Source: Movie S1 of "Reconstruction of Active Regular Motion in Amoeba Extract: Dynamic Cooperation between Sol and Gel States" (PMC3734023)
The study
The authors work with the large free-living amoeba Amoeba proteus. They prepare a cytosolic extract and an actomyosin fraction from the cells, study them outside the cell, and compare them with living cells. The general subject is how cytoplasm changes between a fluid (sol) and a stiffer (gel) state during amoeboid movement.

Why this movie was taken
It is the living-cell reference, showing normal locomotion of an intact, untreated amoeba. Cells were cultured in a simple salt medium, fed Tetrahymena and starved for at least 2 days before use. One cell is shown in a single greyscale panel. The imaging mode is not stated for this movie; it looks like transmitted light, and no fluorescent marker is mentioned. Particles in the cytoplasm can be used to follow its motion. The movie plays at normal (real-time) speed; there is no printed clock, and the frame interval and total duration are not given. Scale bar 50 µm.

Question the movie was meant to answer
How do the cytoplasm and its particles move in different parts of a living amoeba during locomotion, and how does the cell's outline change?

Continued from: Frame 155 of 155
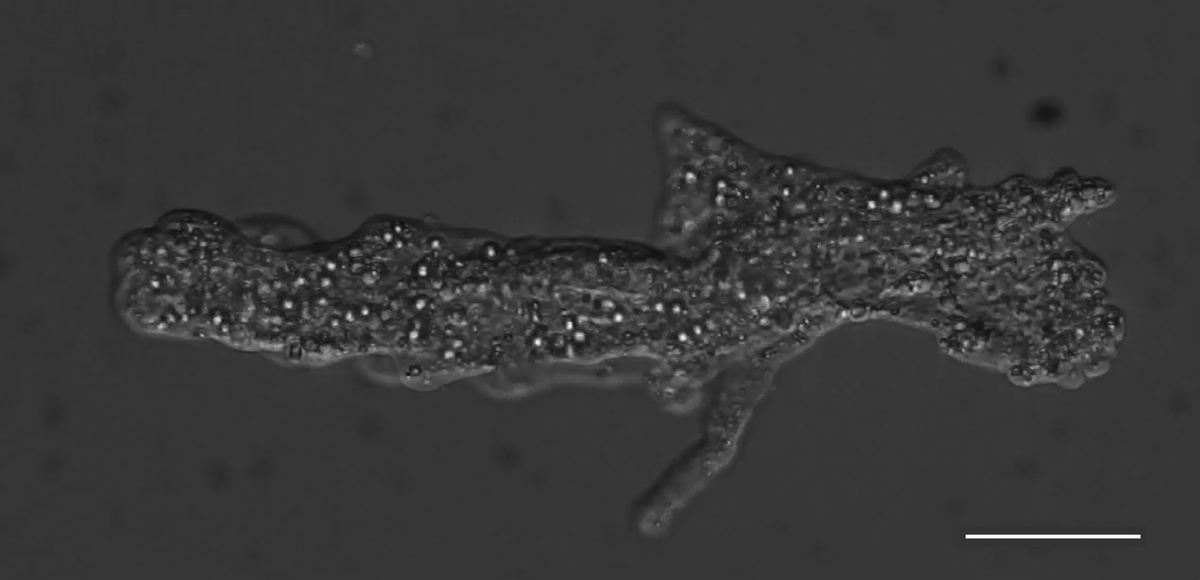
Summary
This *Amoeba proteus* streams fluid endoplasm frontward inside a stiffer ectoplasmic tube. In this species, actin cross-linking stiffens the tube and myosin II contracts the cortex. Times are given as frame numbers, because the frame interval is unknown. From frame 1 to 155, granules along both trunk flanks hardly moved, as expected of gel. Core granules streamed toward the front; one was followed for about 70 µm (frames 1–145). The fastest moved about 0.4–0.6 µm per frame in a core roughly 15 µm wide, and almost nothing moved fast toward the tail. Other granules crept a few micrometres, and one held its place until about frame 113, then joined the stream and was carried about 10 µm by frame 133.

The front advanced about 4 µm and one shoulder of it swelled sideways by about 8 µm, with moving granules veering into it. The uroid drew in about 8 µm, and a small projection near it shortened by roughly 5 µm. A lobe under the trunk swelled about 4 µm. The wedge and slender projections held.

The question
The movie answers most of it. Cytoplasm moves differently by region. Trunk wall granules are stationary. The core streams frontward from a lane ahead of the uroid (about 0.2 µm per frame), fastest in the mid-trunk, and slows behind the tip. Uroid cytoplasm moves frontward as a slow block (about 0.05 µm per frame). Every interval shows this contrast; frames 106–133 best show a granule passing from wall to stream. The leading rim advances modestly, its shoulder swells, the uroid retracts and the trunk's sides barely change. Conversion of sol to gel at the front and gel to sol at the rear was not seen directly, although a granule at the front edge of the uroid sped up from about 0.04 to 0.15 µm per frame (frames 1–77), as recruitment into the stream would look.

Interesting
1. Slowly creeping granules lie among fixed ones, and one fixed granule was released. Weakly cross-linked actin may form a yielding layer between wall and stream. The movements are sure; the mechanism is uncertain, since slow fluid near the wall or a widening stream would look much the same. Bead microrheology with actin imaging at several depths could separate them.

2. The rear shortens in a graded way: non-streaming granules shift frontward by 7–8 µm in the uroid, about 3 µm some 60 µm ahead of its tips, and almost nothing in the anterior trunk. The uroid's retraction and the stream speed up together to about frames 105–130, then ease. This is fairly sure, though an uneven frame interval could exaggerate the shared change. Contraction spread over the rear third may drive the flow, but correlation does not show which leads. Labelled myosin II and local inhibition at tail or front would test this.

3. Several granules along the edges of the front creep tailward or outward by about 2–3 µm while the rim advances. Newly laid wall gel may be pushed aside by incoming endoplasm or may contract backward. The movement is moderately sure; the explanation is a guess. Actin imaging at the front, with pressure released locally, could distinguish them.

